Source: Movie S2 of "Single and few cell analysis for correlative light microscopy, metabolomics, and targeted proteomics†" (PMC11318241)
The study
The authors build a microscope-mounted device meant to open chosen adherent human cells electrically, draw up their contents and spot them on a slide for metabolite and protein measurements.

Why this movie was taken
It documents the cell-picking step under live light microscopy. Cells grow on a poly-L-lysine-treated, grounded, ITO-coated glass slide at 10-30% confluence; they are probably SH-SY5Y neuroblastoma cells, but the file does not name the line and HEK293 cells were also used. The large dark tapered shape is the metal-coated microcapillary (nozzle, tip about 30 µm), positioned by linear stages; the microscope stage is motorised. In the standard protocol the nozzle sits about 10 µm above the slide over a target cell, three square pulses (19 V, 2 kHz) are given and 3 nL is aspirated. Single panel, greyscale transmitted light (the paper describes DIC); no fluorescence colour is shown. No clock is printed and the frame interval is not stated. Scale bar 99.62 µm.

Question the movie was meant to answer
What happens to a targeted cell, and to the cells around it, when the nozzle is used on it?

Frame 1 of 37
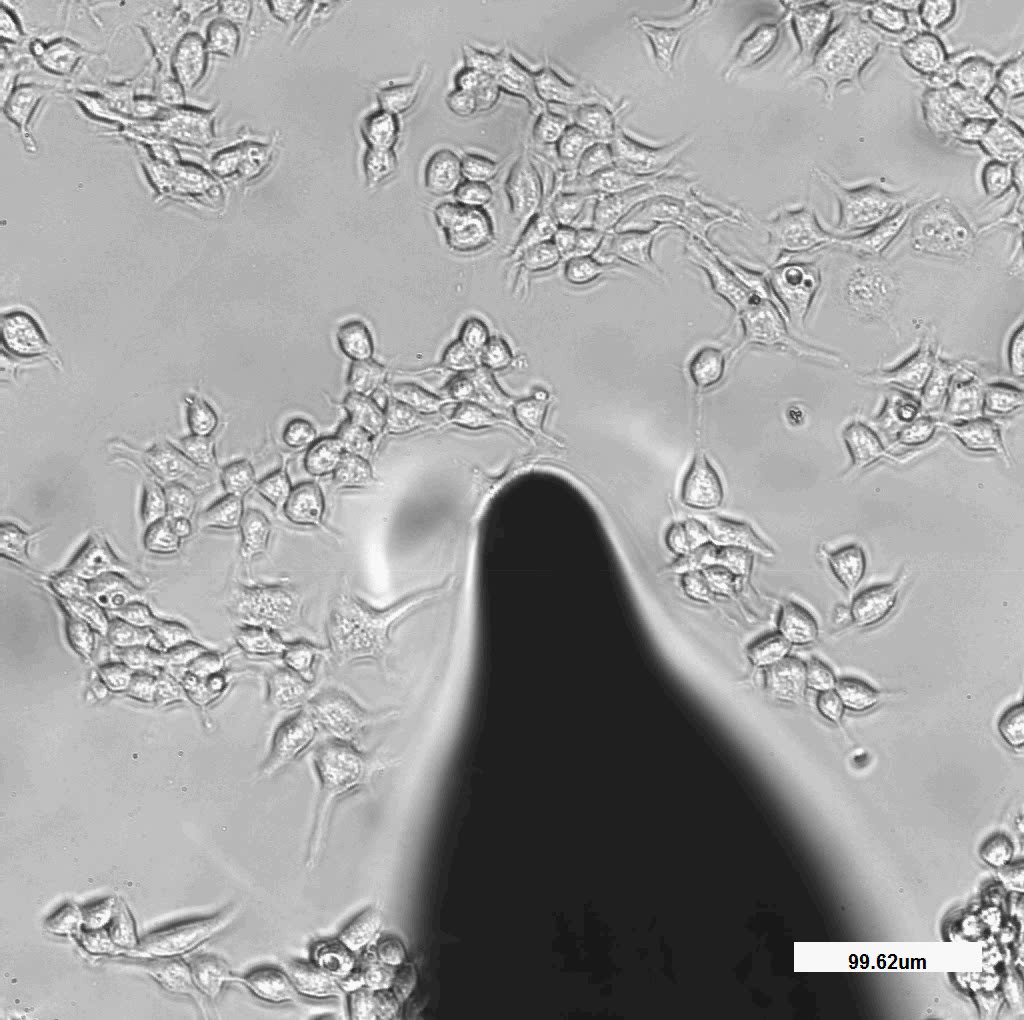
These adherent human cells, probably SH-SY5Y neuroblastoma, grow as small islands joined by cell contacts and thin neurite-like processes, a habit that fits that line but does not prove it. Each cell's shape depends on an intact plasma membrane, a cytoskeleton under tension and adhesions to the poly-L-lysine-coated slide; in general, poly-L-lysine holds cells through charge while they add their own integrin-based adhesions. The experiment will test whether a cell can be opened and emptied without disturbing its neighbours. Field pulses between nozzle and grounded slide should raise the voltage across the nearest membrane until pores form, letting suction draw out cytoplasm and perhaps the whole cell if its adhesions give way.

For now the visible cells look unopened: most have sharp, refractile borders and granular interiors, and processes remain extended. Beside the nozzle, a teardrop-shaped cell is drawn out into a fine, straight strand reaching a rounder cell, which suggests a process under tension and would make a sensitive marker of any pull. A few cells are flatter or vacuolated, and one compact clump may be overcrowded or dying, so the culture was already mixed. The opaque nozzle hides whatever lies beneath it, with only a sliver of possible cell edge at its tip, so the target cannot yet be identified.

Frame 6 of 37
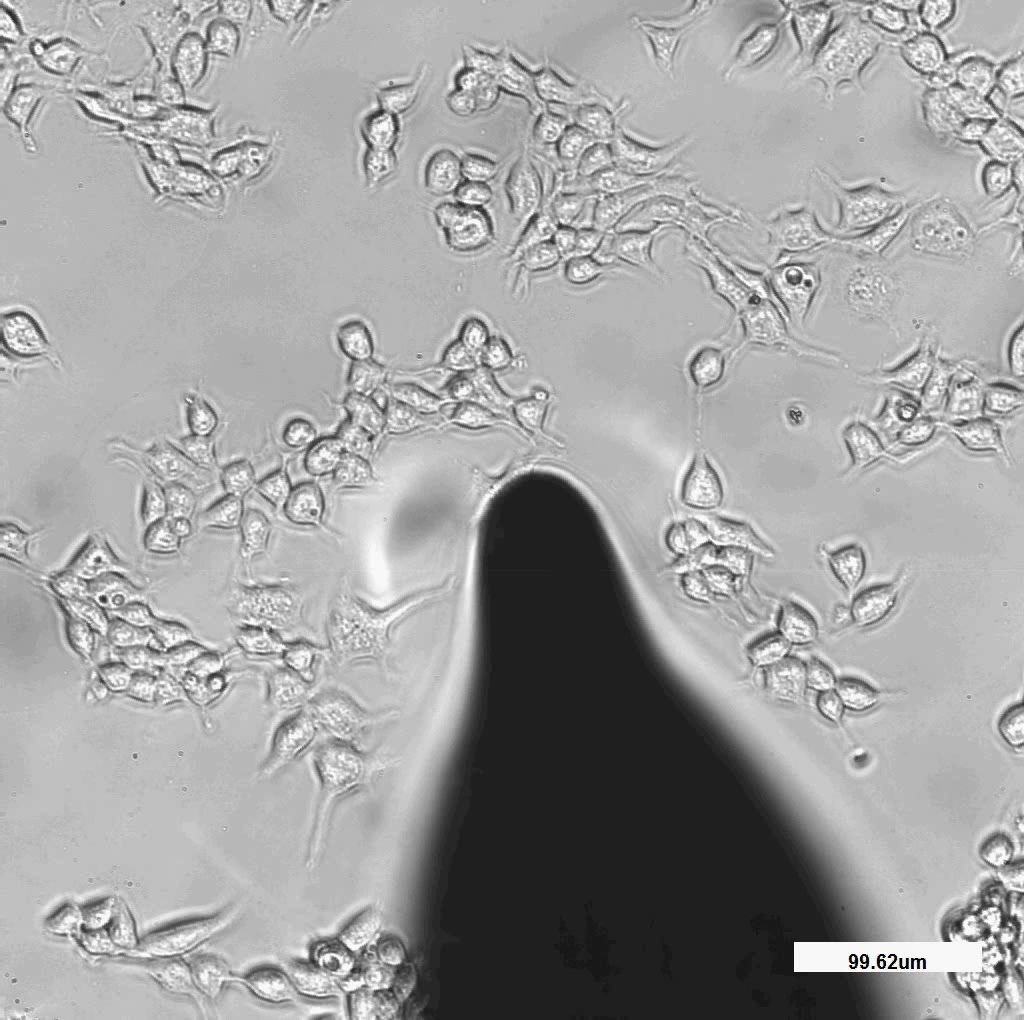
The cells hold steady over this interval: their attachments, borders and processes look the same, with no swelling, blebbing, loss of contrast or detachment in any visible cell. The straight strand between the teardrop-shaped cell and its rounder neighbour has neither slackened nor bent, and the thin process ending in a small round body beside the nozzle shaft also stays in place. Adhesion and cytoskeletal tension therefore seem to be balanced, and nothing suggests that fluid flow or contact with the nozzle is pulling on these neighbours.

This makes a useful baseline: simply having the nozzle close by does not visibly disturb the cells. It cannot show whether pulses have been given, because a cell beneath the opaque tip could be permeabilised unseen, and early pore formation is far too small to resolve in transmitted light. With no known frame interval, the stillness may also cover only a brief time.

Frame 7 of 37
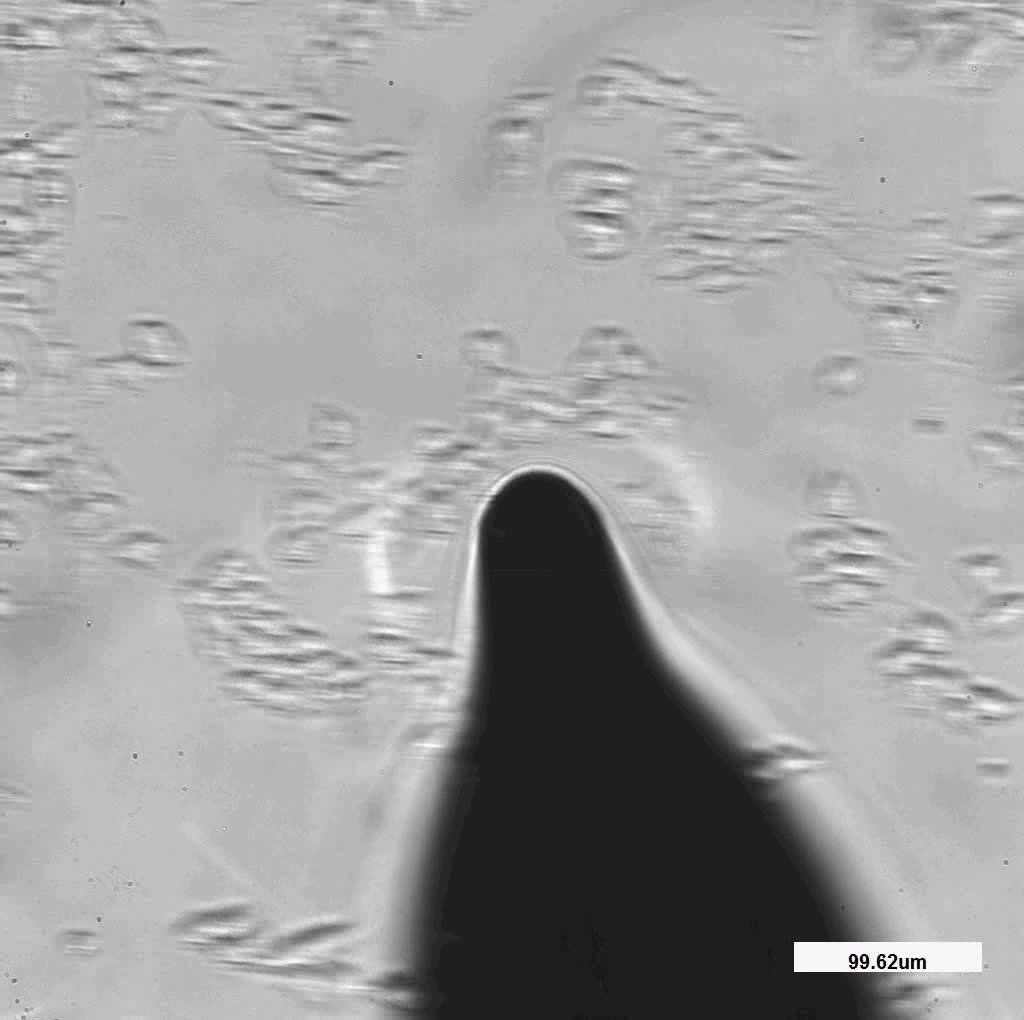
The cells are being carried past the nozzle on their slide, almost certainly by the motorised stage; they are not migrating or being sucked up. Every island shifts the same way by about 70 µm while the nozzle stays put, and spacing within and between islands is kept. Suction would instead pull nearby cells toward the tip, and active migration would not be so uniform. Adhesions to the slide and between cells therefore appear to withstand this movement through the medium.

The move exposes material that the nozzle had hidden: a faint, low-contrast patch beside the tip and a more refractile cell emerging from under the shaft. The patch could be thin, spread cells or the remains of an opened one, but motion smear prevents a choice. It also erases fine processes, so the missing strand between the teardrop-shaped cell and its neighbour is not evidence of breakage; the two cells remain about as far apart. No picking is visible yet. The stage may be bringing another cell into position or simply uncovering what lay under the nozzle.

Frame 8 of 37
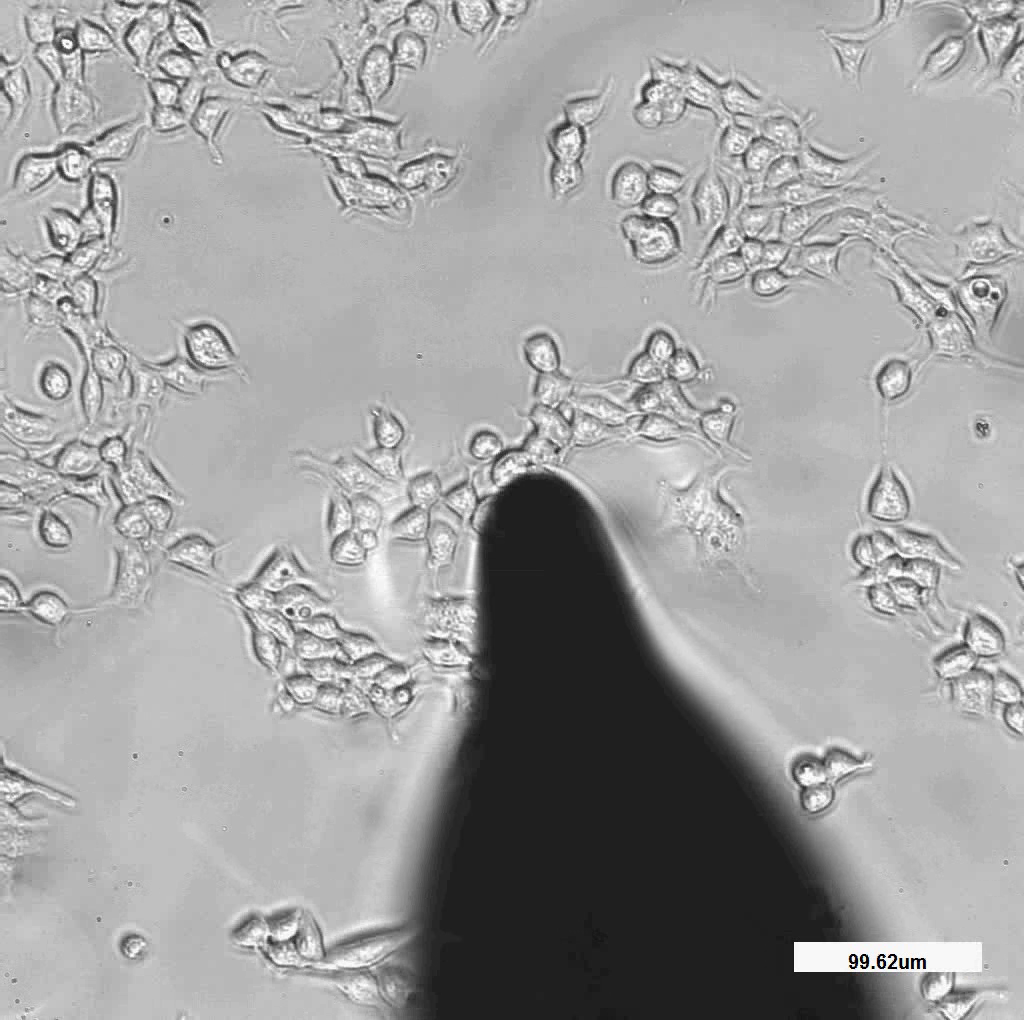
The slide has carried the cells about another 30 µm past the nozzle and they are now nearly still, with attachments intact. The strand between the teardrop-shaped cell and its rounder neighbour is straight and continuous again, confirming that its loss was only motion blur. That process and its end anchors therefore tolerated the drag of the move.

The patch beside the tip now resolves as one flat, granular cell with a small ring-like body inside it, perhaps a nucleolus or vacuole, and a faint trailing process. Its upper edges curve smoothly inward between pointed corners. In other adherent cells such concave edges form where a contractile cytoskeleton pulls between adhesions, so this is probably a living, well-spread cell, like the flat one seen earlier beside the shaft. The slide around it is as bright as elsewhere and carries no gas or debris. An already opened or dying cell remains possible, because a flattened remnant would also be faint, but no opening was seen.

The tip now overlaps a chain of cells whose exposed members still look refractile and intact; nothing shows that it is acting on them.

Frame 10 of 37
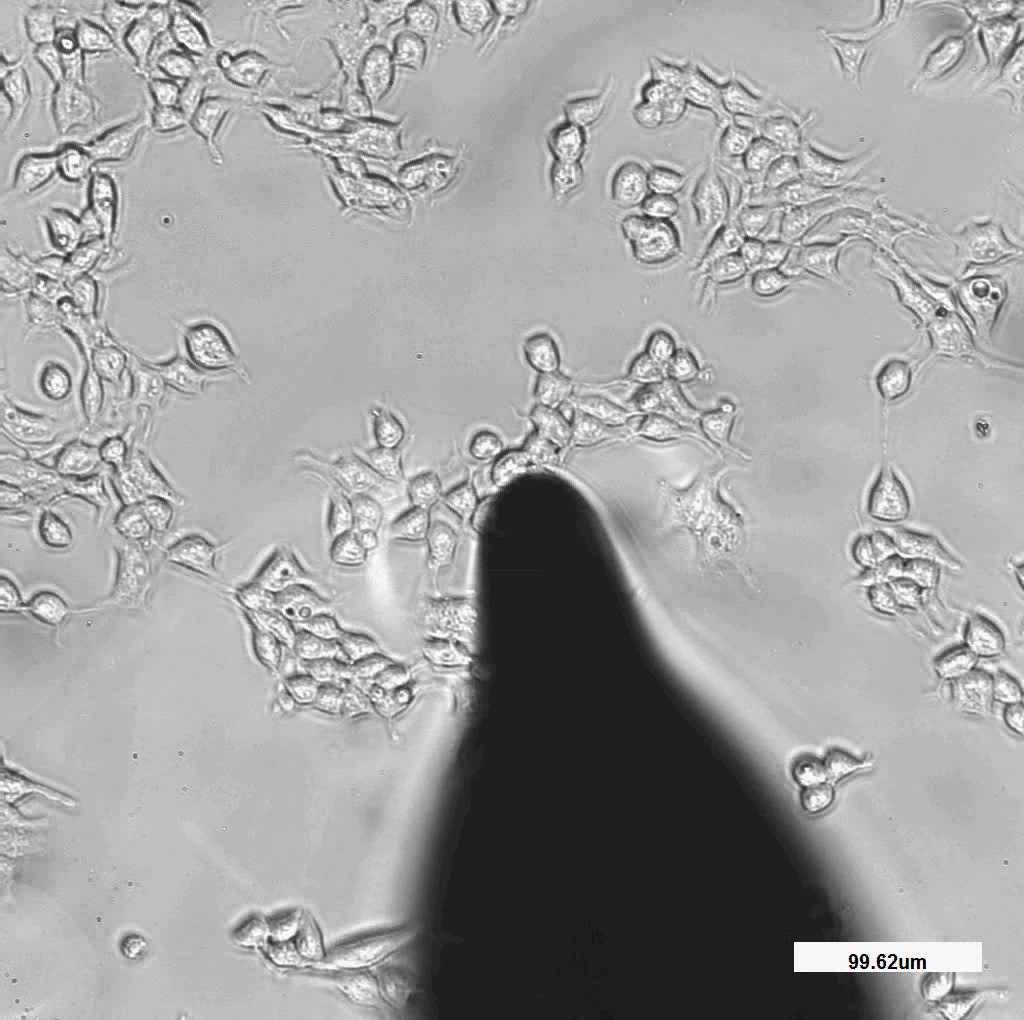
The cells are at rest again and none visibly changes. The slide has stopped moving, and the chain of cells at the nozzle tip keeps its bright, sharp borders, with no swelling, blebbing or drift toward the opening. The exposed cells there therefore still appear to hold their membrane barrier and adhesions, and there is no sign of suction acting on them. A cell hidden under the tip could still be responding unseen.

The flat, granular patch beside the nozzle also stays the same, with its ring-like body and trailing processes in place. It is neither losing more contrast nor dispersing, so if it is an opened cell, most of the loss probably happened before it came into view, and what remains is anchored to the glass. A thin, spread living cell would look equally stable over so short a stretch, so this does not settle its identity.

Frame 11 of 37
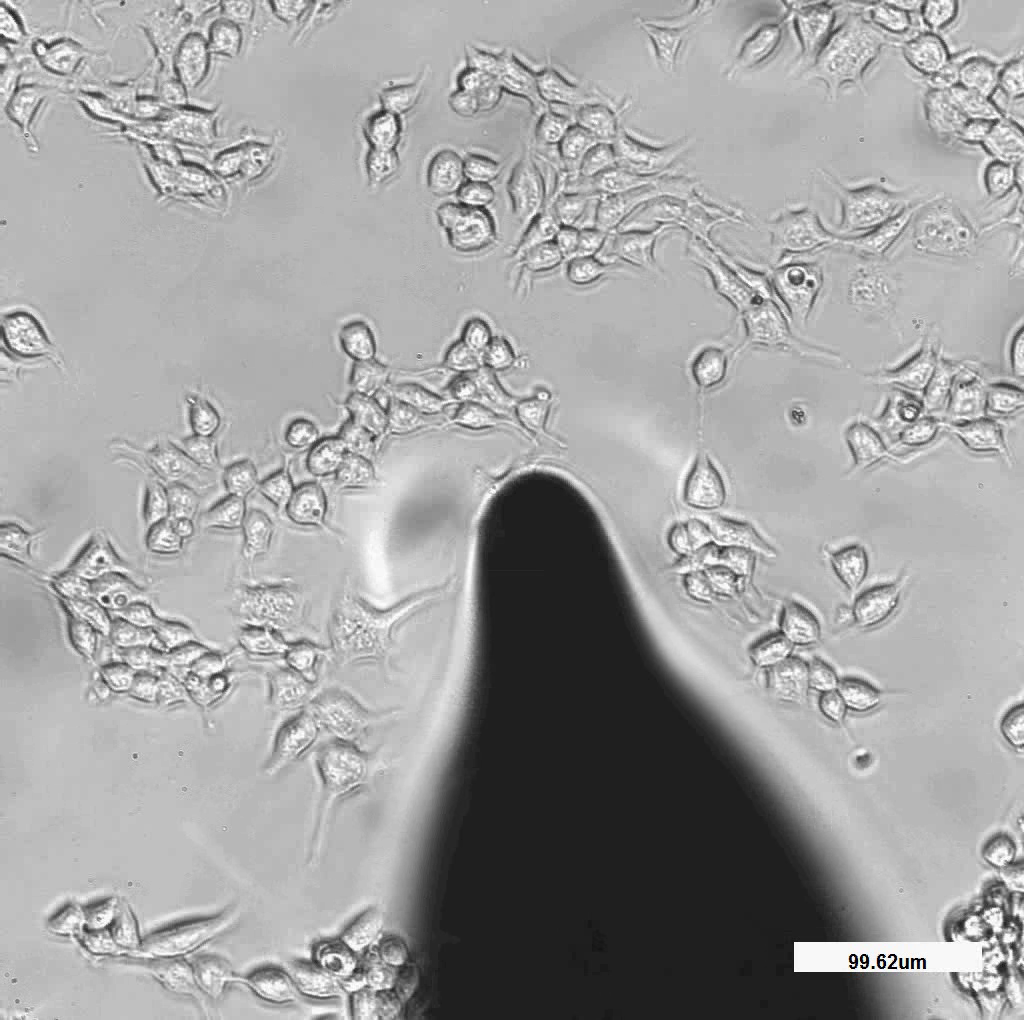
The cells are back where they started: the stage has reversed and carried the slide about 97 µm the opposite way, to within roughly 1 µm of its opening position. They stay attached through this third drag. The islands keep their spacing, and the strand from the teardrop-shaped cell to its rounder neighbour is still straight and continuous. The chain that lay at the tip has come clear with refractile, sharply bordered cells and no remnant where the tip had been, so the nozzle's visit there left no visible harm.

The flat, granular cell has gone back under the tip, with only a little of its concave, beaded edge showing. That edge is the same sliver seen at the tip at the start, so this cell was under the nozzle all along and is the likeliest target; the intervening move was probably a look at it. Other flat, granular cells are again visible beside the shaft, one with a long, intact process. Large, flat, strongly adherent S-type cells are known alongside the smaller neurite-bearing cells in SH-SY5Y cultures (PMC3776921), which fits this one. No opening or aspiration is visible yet.

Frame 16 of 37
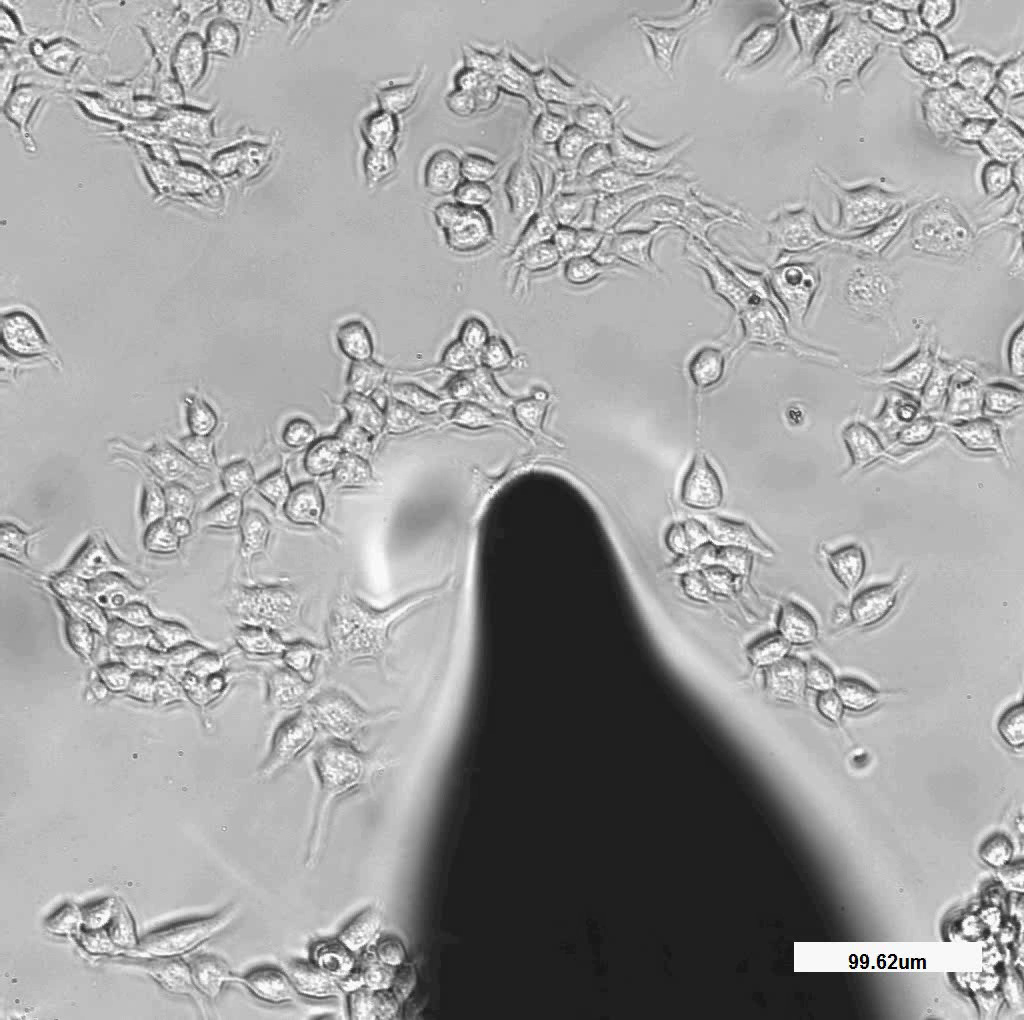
The cells hold still and none visibly responds, although the nozzle now rests over the faint, granular patch, the likeliest target. The nearest informative neighbours are the chain cells just ahead of the tip: they keep refractile borders, and their fine processes reaching toward the nozzle are neither drawn in nor retracted. The sliver of patch edge still showing at the tip also stays put. The strand from the teardrop-shaped cell and the thin process ending in a small round body remain straight, so adhesion and tension around the nozzle appear undisturbed.

This pause may be when the nozzle is lowered, pulsed or used to aspirate, but nothing visible shows that any of these has happened. If pulses were given, the exposed neighbours show no swelling or blebbing, which in other cells can follow strong permeabilisation. The hidden cell's fate can only be judged once the nozzle or slide moves away.

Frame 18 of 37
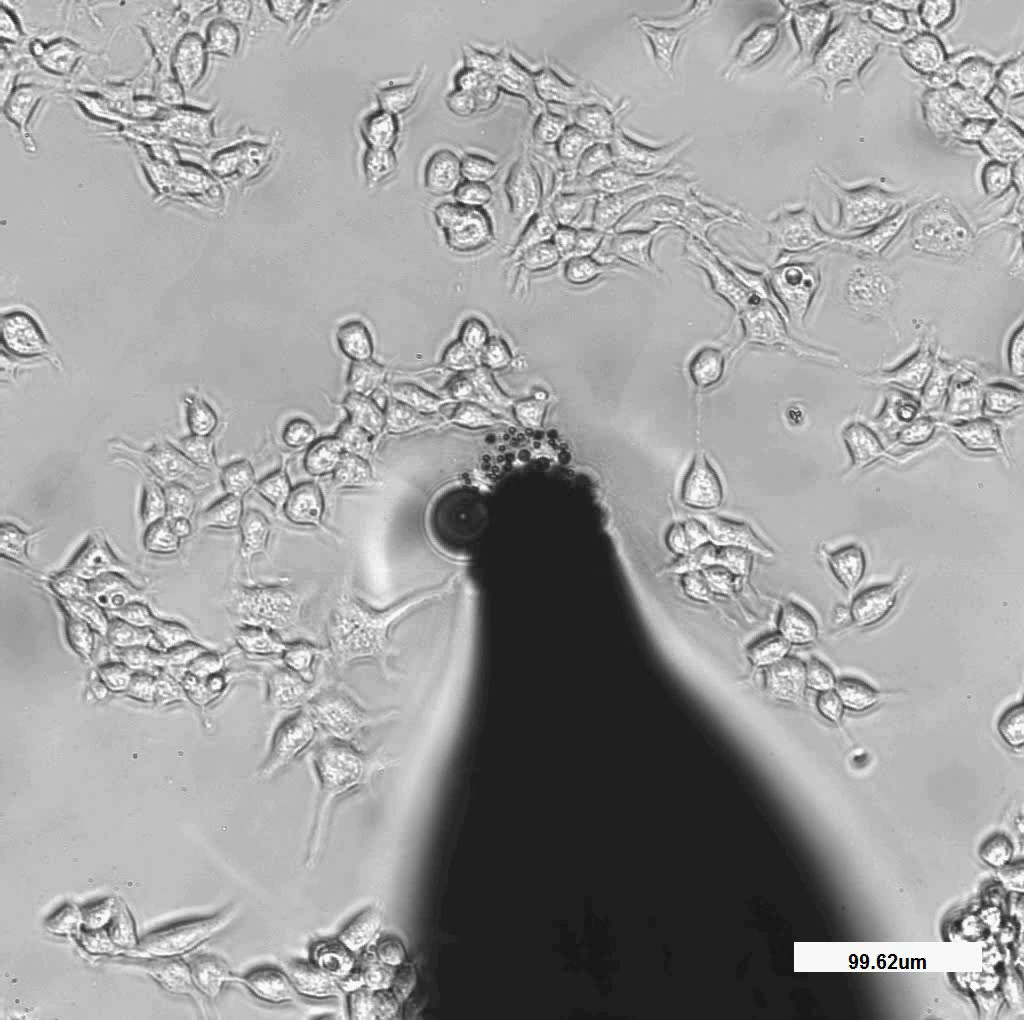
The pulses have probably just been delivered: within a single frame step, gas erupts around the nozzle tip and the bare slide darkens. Bubbles a few micrometres wide gather ahead of the tip, beads roughen the nozzle's flanks, and one about 36 µm across sits beside it. Their dark, sharp outlines suit gas rather than membrane blebs, and gas together with darkening favours electrolysis over air pushed from the bore. In neutral saline, ITO darkens irreversibly when it is reduced to metal, at potentials that also release hydrogen (PMC10895603), so the slide probably acted as cathode.

The darkening is strongest next to the tip and fades out by about 150 µm, so current probably reached the glass around many neighbours. Their bodies, and the flat cell's long process, stand out as areas that darken much less. Attached cells therefore seem to have shielded the coating beneath them.

The same field should porate the cell under the tip, with pH change, heating and bubble shear possibly adding damage, but nozzle and bubbles hide most of it. Bubbles also cover the nearest processes of the chain ahead. The exposed chain cells stay refractile and the teardrop cell's strand straight, so no visible injury has spread yet; poration without shape change remains possible.

